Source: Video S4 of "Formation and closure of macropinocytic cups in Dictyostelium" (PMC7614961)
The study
The authors use lattice light-sheet microscopy and 3D image analysis to follow macropinocytosis, the uptake of medium into micron-sized vesicles, in living Dictyostelium amoebae.

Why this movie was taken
It adds further examples to the basic description of cups. The text cites it for Ax2 cells (axenic strain lacking the RasGAP NF1) and for DdB, Ax2's non-axenic parent with intact NF1, grown in enriched medium. The file therefore seems to join several clips, with the clock probably restarting; which strain is in which clip is unsure. Colours, inferred from the paper's figures: green, PIP3 reporter (PkgE-PH-GFP), marking the membrane of macropinocytic cups; magenta, F-actin reporter (lifeAct). Left to right: magenta, green, merge. In the first clip each panel appears to be a three-way maximum-intensity projection (xy top left, xz below, yz right); the last frame shows one view per panel. Volumes in the study were taken about every 1.7 to 3 s. The clock reads 0 s in the first frame and 244 s in the last. Scale bar length not stated.

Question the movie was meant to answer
How do PIP3 domains and F-actin in cups change over time, and what becomes of individual cups, in these cells?

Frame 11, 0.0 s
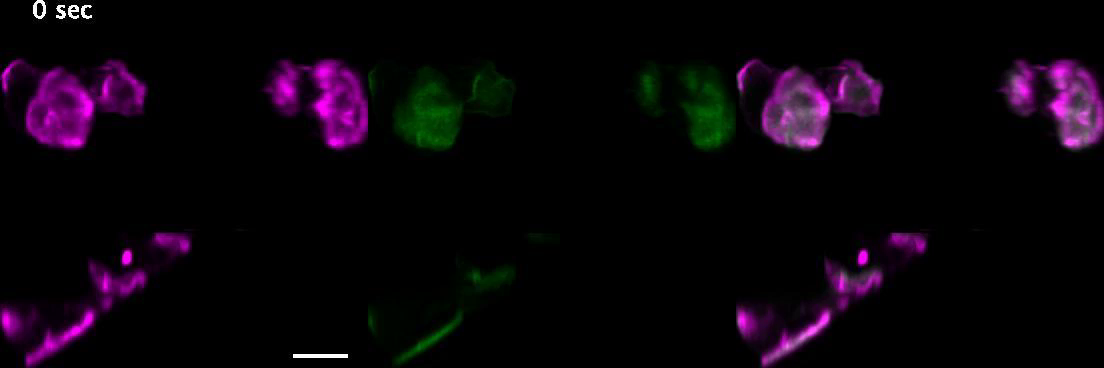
Dictyostelium amoebae feed on liquid by macropinocytosis, and this movie asks how the signalling lipid and the actin scaffold of their cups change together until each cup seals or fails; a title calls this first example complex cup closure. From other work, active Ras and PI3-kinase build a self-organising PIP3 patch in the plasma membrane. Actin polymerisation, driven by SCAR/WAVE, concentrates around the patch edge and pushes the membrane up into a ruffle, with further actin supporting the cup interior. Lips that close trap medium in a vesicle, which then sheds its actin and PIP3. NF1 limits Ras activity, so Ax2, which lacks it, makes larger patches and cups than DdB.

Here, a broad actin-rich sheet and a smaller lobe are probably parts of one cell, since in side view a dim body with thin cortex joins them. An actin-lined arc at the edge may be this cell's far flank or another cell. LifeAct is densest in a few peripheral patches and folds of the sheet, so actin assembly is already locally concentrated. PIP3 reporter also covers the sheet, yet in side view both reporters lie in one thin oblique surface. That is probably ventral membrane seen face-on, not a cup wall; axenic strains often carry such ventral PIP3 patches, called basal waves (PMC5154761). The lobe's reporter follows its margin. One time point cannot show whether any cup is growing or closing.

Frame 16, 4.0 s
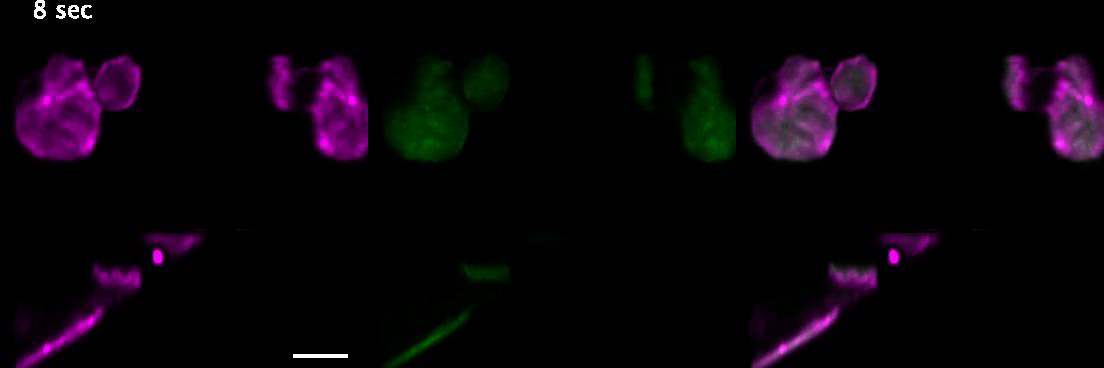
Over these 8 s by the movie's clock, both reporters reorganise within seconds, which fits fast local PIP3 and actin turnover. The small lobe gives the clearest sequence. The PIP3 band along its side facing the ventral sheet intensifies until about 3 to 5 s, then fades to a diffuse signal. Meanwhile its spiky, actin-rich margin becomes a smooth cortical ring. PI3-kinase activity probably falls there, or phosphatases win, and the protrusions retract. Movement of the patch could also explain it, and no sealed vesicle appears.

The sheet broadens, and small folds carrying both reporters blur away by 5 s. New actin concentrations then appear across its upper part and along its flank, without matching PIP3 peaks. In side view the sheet stays thin, flat and oblique through these changes, which strengthens the ventral-membrane reading. A spreading basal wave is a likely explanation. The dim body linking sheet and lobe also persists, as expected if they belong to one cell.

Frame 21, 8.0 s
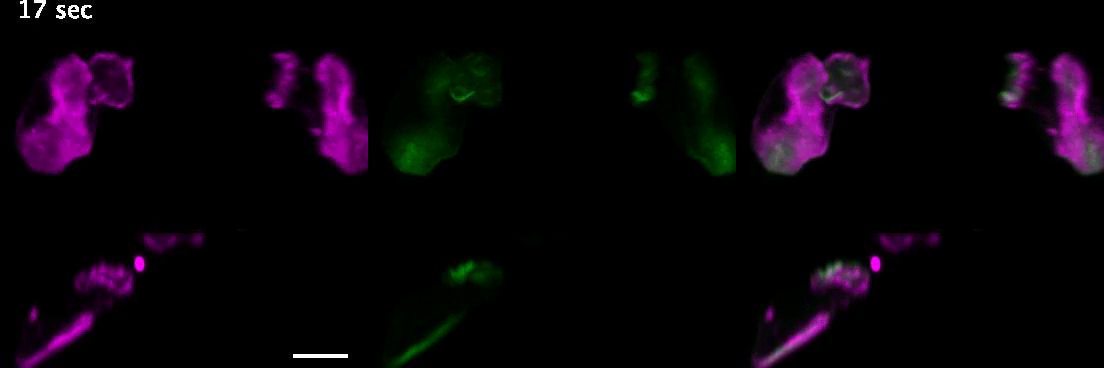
The lobe has started a new PIP3 domain, the best candidate cup so far. Between about 11 and 13 s on the clock, actin puncta gather on its margin near the sheet, and a faint curved PIP3 line is already there at 13 s. By 15 s, the reporter forms a sharp crescent around a dark hollow, and it stays bright at 17 s. In side view, the lobe thickens and becomes ragged, with PIP3 concentrated on one face, as expected of a curved, growing cup wall. Actin leads by no more than a volume. Other work also finds that cups arising afresh begin as small PIP3 spots where actin is polymerising (PMC7616836). The domain follows the earlier band's fading, suggesting that PI3-kinase signalling can re-ignite within seconds. No closure is visible.

The ventral sheet lengthens and segregates its reporters: dense actin fills its waist and upper part, while PIP3 weakens there and remains stronger at the opposite end. As it narrows, it uncovers a faint actin-lined outline beside it, which looks like the cell's ordinary cortex. The ventral actin patch is therefore probably withdrawing within the cell's footprint, without the cell itself being pinched.

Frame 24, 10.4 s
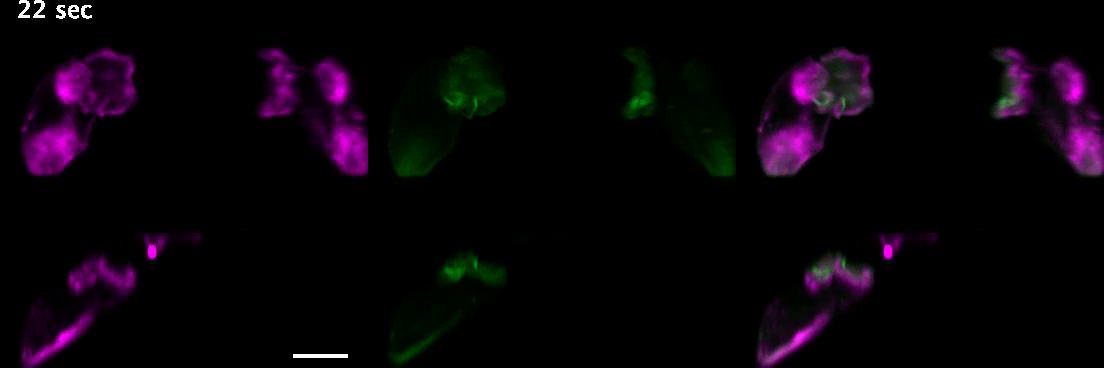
The lobe's new PIP3 domain is growing into folded, three-dimensional membrane. Its single crescent doubles into two adjacent folds at about 18 to 20 s on the clock. By 22 s it has become a ring-like pocket beside the ventral sheet and a separate curved wall with actin at its outer end. In side view, a ridge rises between two lobes and the reporter extends onto both, so the patch is probably spreading or dividing as actin pushes up walls around it. Splitting is common: in axenic cells, most new cups form from existing ones (PMC5154761). The ring could be an open cup mouth seen end-on; nothing shows that it has sealed.

The ventral sheet loses actin across its waist, leaving dense patches at either end, while PIP3 fades at the lower end. A thin cortical outline spans the gap, and the side view shows dim cell body above the oblique surface. The sheet is therefore probably a ventral patch breaking up beneath an intact cell, and the same cell body continues up to the growing cup.

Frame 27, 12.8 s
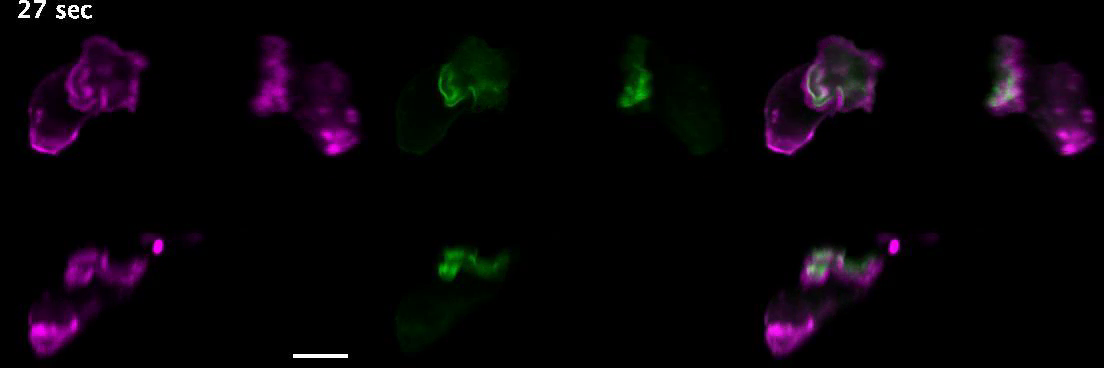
The cup is widening, with signalling and scaffold arranged as expected. Its small PIP3 ring opens between 22 and 25 s on the clock into a larger, brighter crescent, which has a doubled wall by 27 s. In side view, PIP3 lines the upper face of the concave lobe while actin underlies and flanks it. The other lobe also holds PIP3 within an actin shell, and a ridge carrying both reporters separates them. PI3-kinase activity is probably spreading along the inner membrane while actin pushes the walls outward. These may be two cups or one folded cup; neither has visibly sealed.

The ventral sheet breaks down: its upper actin patch and nearly all its PIP3 are lost, and the oblique surface fragments within about 3 s. It was a transient assembly of both reporters, as expected of a ventral actin wave dying out. The far end of the cell draws in as actin sharpens into a cortical rim there, consistent with retraction, probably by an adhesion loss or contraction that is not labelled here. That end is now plainly the rear of the cell that carries the cup.

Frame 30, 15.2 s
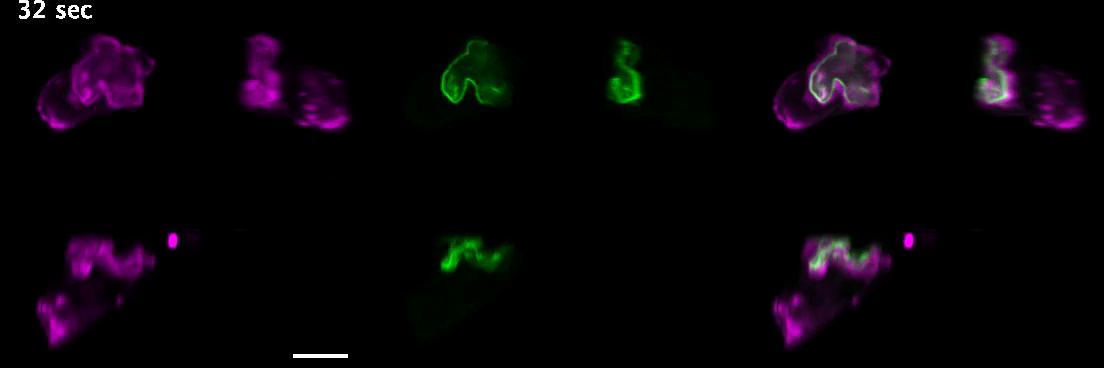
The PIP3 domain is spreading into one continuous sheet, so the two candidate cups now look like a single deeply folded one. Between 27 and 32 s on the clock, its doubled crescent resolves into a thin line that runs around the upper lobe and along both sides of a notch. In side view, PIP3 bridges the ridge between the hollows while F-actin stays underneath and at the flanks. PI3-kinase signalling probably propagates across the fold, with actin supporting the cup floor and walls. No separate closed loop has formed. The cup has now reached the edge of the imaged volume, so part of its mouth may be hidden.

The cell's rear draws in, and its actin rim breaks into spots, consistent with continued retraction. One actin-lined flank runs from the rear to the cup base, so this is a single cell with its cup at the other end. The rear's reporter has faded as the cup's has brightened; a growing patch would draw it from shared cytosol, though bleaching or display scaling could contribute.

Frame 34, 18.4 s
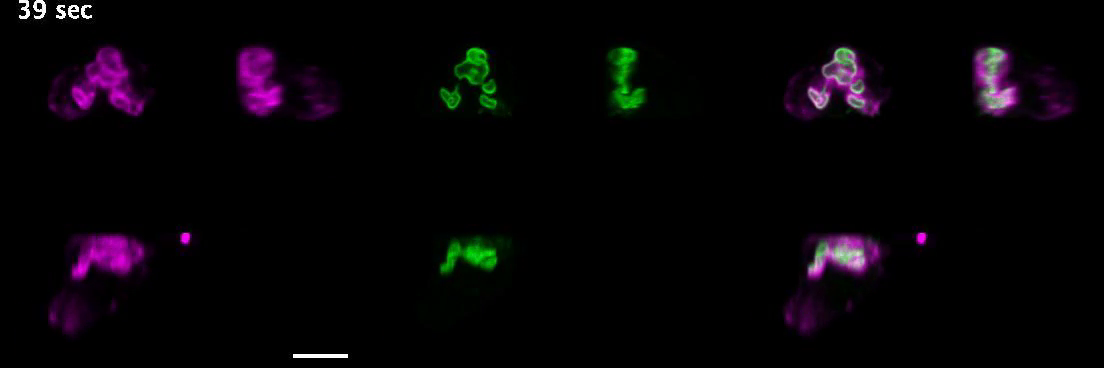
The cup is breaking up into several compartments, the first strong sign of closure. At 34 s on the clock, the PIP3-lined wall pinches across the lobe nearest the rear, leaving a closed V-shaped loop tied to the main cavity by a thin thread. A bright line seals off a second loop on the opposite lobe by 35 to 37 s. By 39 s a third lies beside it, and the main cavity has narrowed at a waist. The hollow between the lobes fills in side view.

Walls are probably meeting and fusing at the folds, so one cup would yield several macropinosomes. Actin thickens around the loops and could be pressing the walls together. The thread may be a collapsed neck or two apposed membranes. Loops could still connect at other depths, or open beyond the edge of the imaged volume, which cuts through the cup. All keep PIP3 and actin, so none has visibly matured. At the rear, the actin rim dims and shrinks, in line with continued retraction.

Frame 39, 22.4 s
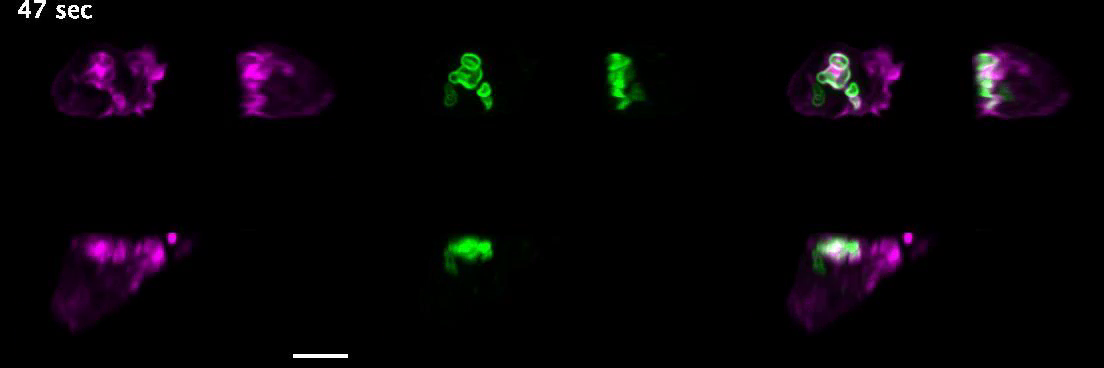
The compartment nearest the rear has probably sealed and begun to mature, and it sheds its actin before its PIP3. Its thread to the main cavity disappears by about 40 to 42 s on the clock. The V-shaped loop then contracts, and LifeAct on it falls to about a third of its peak by 47 s, when two small, touching rings carry a dimmer PIP3 signal almost alone. Actin disassembly and PIP3 turnover would explain this order. The paired rings could be one folded vesicle rounding up or two dividing.

The main cavity also subdivides into an oval ring and adjoining lobes, still PIP3-rich with actin between them, so I cannot call it sealed. The compartments on the opposite lobe likewise keep both reporters.

Meanwhile, F-actin builds along the flank beyond them, which pushes outward into a ragged margin without PIP3. This is probably a new pseudopod, perhaps using actin freed from the cup. One faint cortex surrounds both cup and rear.

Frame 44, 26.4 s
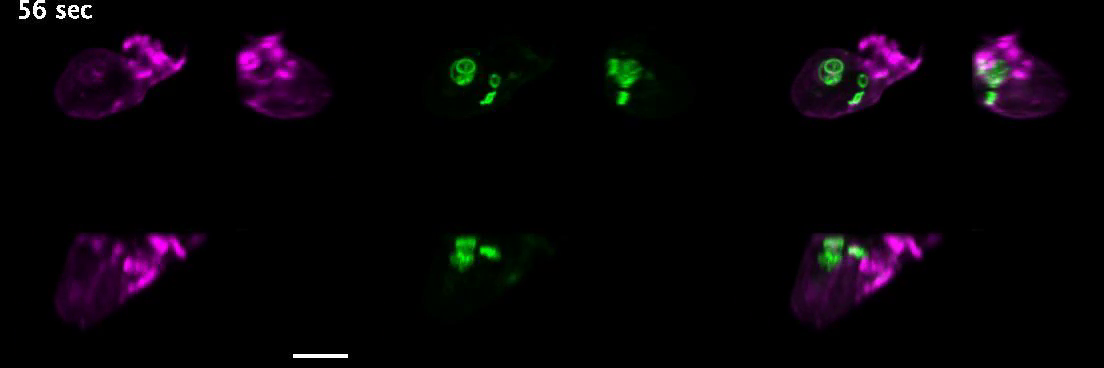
The cup's main compartments are now probably internal macropinosomes, as they shed actin while still marked by PIP3. LifeAct fades around the main cavity from 49 s on the clock and is only a faint ring by 56 s. Between 54 and 56 s, the cavity's linked lobes are replaced by nested-looking rings. In side view, the PIP3 signal sits as stacked blobs reaching deeper into the cell, so these are more likely overlapping vesicles than one inside another. The earlier-sealed pair sinks inward and loses its PIP3 by about 54 to 56 s, roughly ten seconds after losing actin, in keeping with later lipid turnover. On the opposite lobe, a small ring separates from an angular, PIP3-bright compartment that keeps some actin and may be younger or still open.

Meanwhile, the actin-rich pseudopod extends into a hooked, ruffled front with only faint PIP3. One smooth cortex now encloses vesicles and rear. Actin is probably being redeployed from finished cups to this front, though new assembly would look the same.

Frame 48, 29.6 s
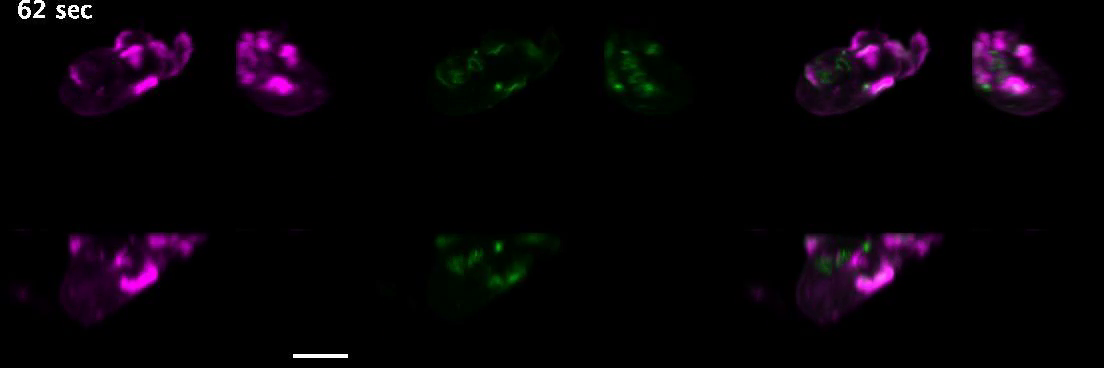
The macropinosomes are now losing PIP3 together, completing the actin-first, lipid-second order seen in the earlier-sealed pair. The overlapping rings stay recognisable but dim steadily to faint, broken outlines by 62 s on the clock, and the small separate ring is gone by about 59 to 61 s. Lipid phosphatases probably remove PIP3 faster than PI3-kinase can replace it on the internal vesicles. The angular compartment, whose closure I left open, rounds up within 2 s into a compact, actin-poor vesicle with a tiny satellite, so it has probably sealed and relaxed, then shrinks to a dim spot.

F-actin meanwhile intensifies into a thick flank patch beside the front, which curves like a hook in side view. Weak PIP3 lines now appear along this patch and the front's ruffles, perhaps starting a new cup as reporter is released from the vesicles. A second actin patch builds at the cell margin beyond the fading rings, with no strong PIP3, so it may be only a protrusion.

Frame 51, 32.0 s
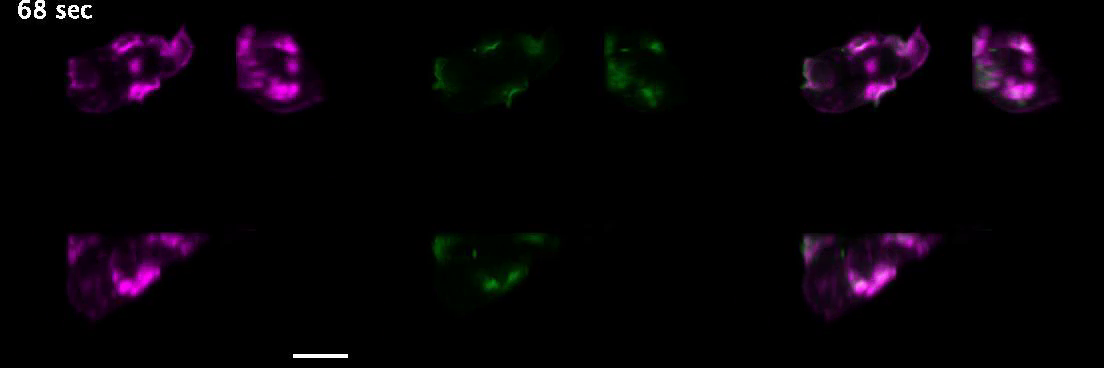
The cell has finished with its first set of macropinosomes and is starting PIP3 domains at new sites on its surface. The remaining PIP3 rings fade from view by about 66 s on the clock, and so does the small vesicle left from the angular compartment.

The margin beyond those vesicles, which I thought might be only a protrusion, now gains a PIP3 crescent from 64 s. By 68 s it is a ragged edge carrying both reporters, with a faint actin-lined rounded area behind it. Actin came first here, as it seemed to in the earlier cup.

Along the flank, the weak PIP3 line strengthens over the thick actin patch, and by 66 to 68 s a thin PIP3-bearing spike projects outward. In side view the actin forms a U with PIP3 along it, which suggests a young cup. PI3-kinase is probably re-igniting at both places, helped perhaps by reporter freed from the vesicles. Neither site has a clear enclosed cavity yet.

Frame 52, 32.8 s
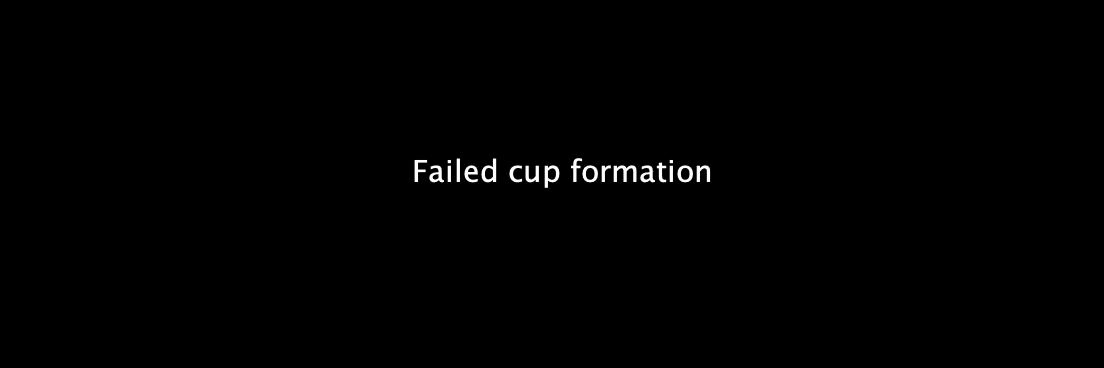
No cell is visible now: the first clip has ended, and a title announces failed cup formation. The two young PIP3 sites at the margin and flank were still open at 68 s on the clock, so their fate stays unknown. The first clip was itself titled complex cup closure, which agrees with my reading that its main cup closed into several macropinosomes. The next example is presented as the contrast.

Failure is an expected outcome of this system. A cup must keep its Ras and PI3-kinase patch active while actin raises and brings together its lips; if signalling dies early, or the lips do not meet, the walls probably sink back into the surface and no medium is trapped. The test in the next clip is therefore where PIP3 is lost: from flattening surface membrane in a failed cup, or from an enclosed internal ring, as in the first cell. The strain is not stated, so failure cannot yet be linked to NF1.

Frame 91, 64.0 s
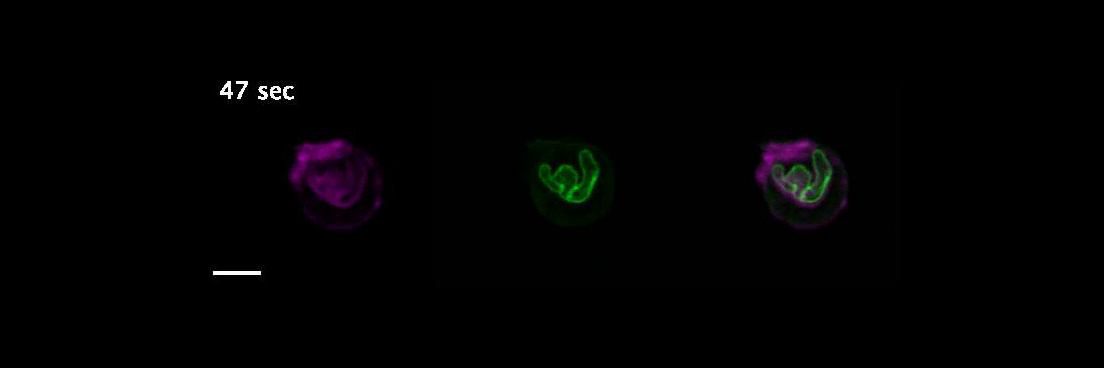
The new clip shows two PIP3 domains with opposite fates, apparently at the two ends of one cell, since a faint cortex joins them. The smaller domain dies without forming a cup that closes. At 4 s on the clock it is a strip of surface membrane carrying both reporters, but by 14 s its PIP3 has dimmed while F-actin remains and broadens. By 26 s only a shrinking actin patch is left, and by 37 s that end has drawn in as the cell rounds up. Losing PIP3 first, without an enclosed cavity, suggests PI3-kinase signalling collapsed and actin lost its template. No mark says that this is the titled failure.

The larger cup, meanwhile, folds inward. Its PIP3 outline brightens and narrows by 26 to 33 s into a lobed, apparently closed compartment, perhaps gaining reporter from the lost domain. From about 36 s both reporters fall together on its outline, each down by about 40% at 46 s, so this vesicle lacks the clear actin-first step of the first cell. The closed outline, deep in the cell, still suggests that it sealed, though a hidden opening is possible. New actin gathers at the margin beside it with little PIP3, probably a protrusion.

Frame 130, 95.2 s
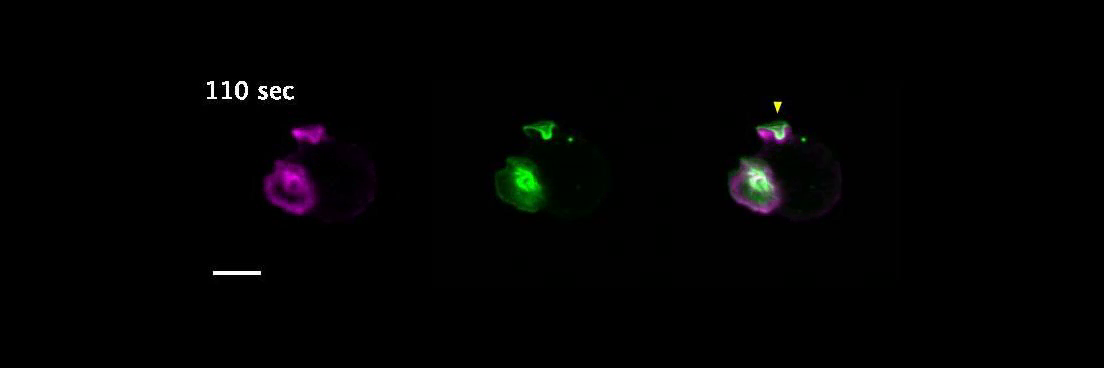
The cell finishes its internal macropinosome and converts two actin-rich protrusions into new cups. The lobed compartment loses about two thirds of its remaining PIP3 between 47 and 57 s on the clock; its last bright arm, now almost without actin, curls up and is gone by 68 s. That loss from deep inside the cell strengthens the case that it had sealed.

The marginal actin meanwhile splits into two bulges, intensely LifeAct-positive by 62 s, when neither carries detectable PIP3. PIP3 appears at the tip of the smaller by 68 to 72 s and inside the larger by about 76 s, so actin leads by several seconds. These were probably pseudopods on which Ras and PI3-kinase then ignited, perhaps recruiting reporter released from the old vesicle.

The larger bulge widens into a PIP3-rich, folded interior with an actin rim by 110 s. The smaller one, on a narrow stalk, forms a PIP3-lined notch backed by actin, which flattens and broadens. An arrowhead marks it from 94 s, so this is probably the titled failed cup. Its PIP3 is still strong, and it has not yet visibly collapsed.

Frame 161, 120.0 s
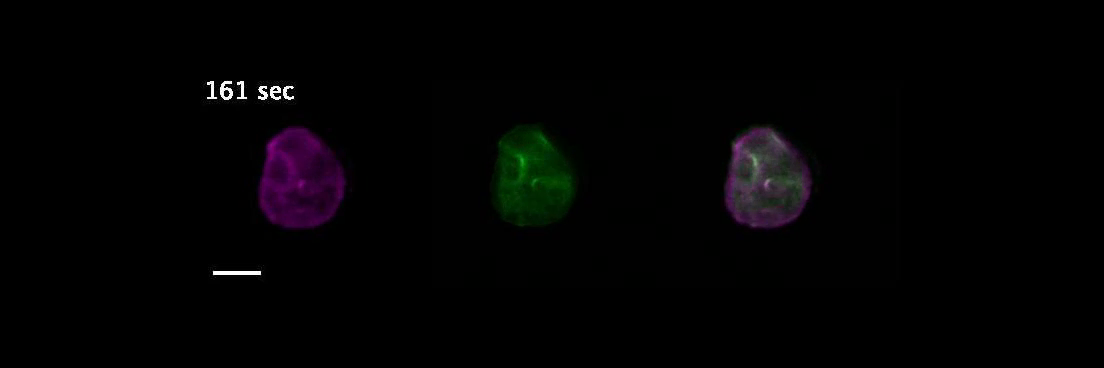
The marked cup fails, while the larger domain takes over most of the cell's visible footprint. The PIP3-lined notch of the failing cup flattens to a line by 119 s on the clock and fades from 127 to 135 s. At 145 s only a thin actin strip remains, gone by 153 s. No enclosed ring ever separates, so no medium was visibly captured. PI3-kinase signalling probably collapsed first, and the actin then lost its support. This is the reverse of the actin-first loss on sealed macropinosomes.

The larger PIP3 domain spreads across the rounded cell body behind a continuous actin rim, dimming as it grows. A limited reporter pool is probably diluted over more membrane, and competition for shared signalling components may have starved the smaller cup. The spreading sheet could be a giant, shallow cup or a ventral actin wave. A small fold with actin and a PIP3 arc persists inside, and a second curved PIP3 fold appears near the rim by 161 s, but neither has clearly sealed.

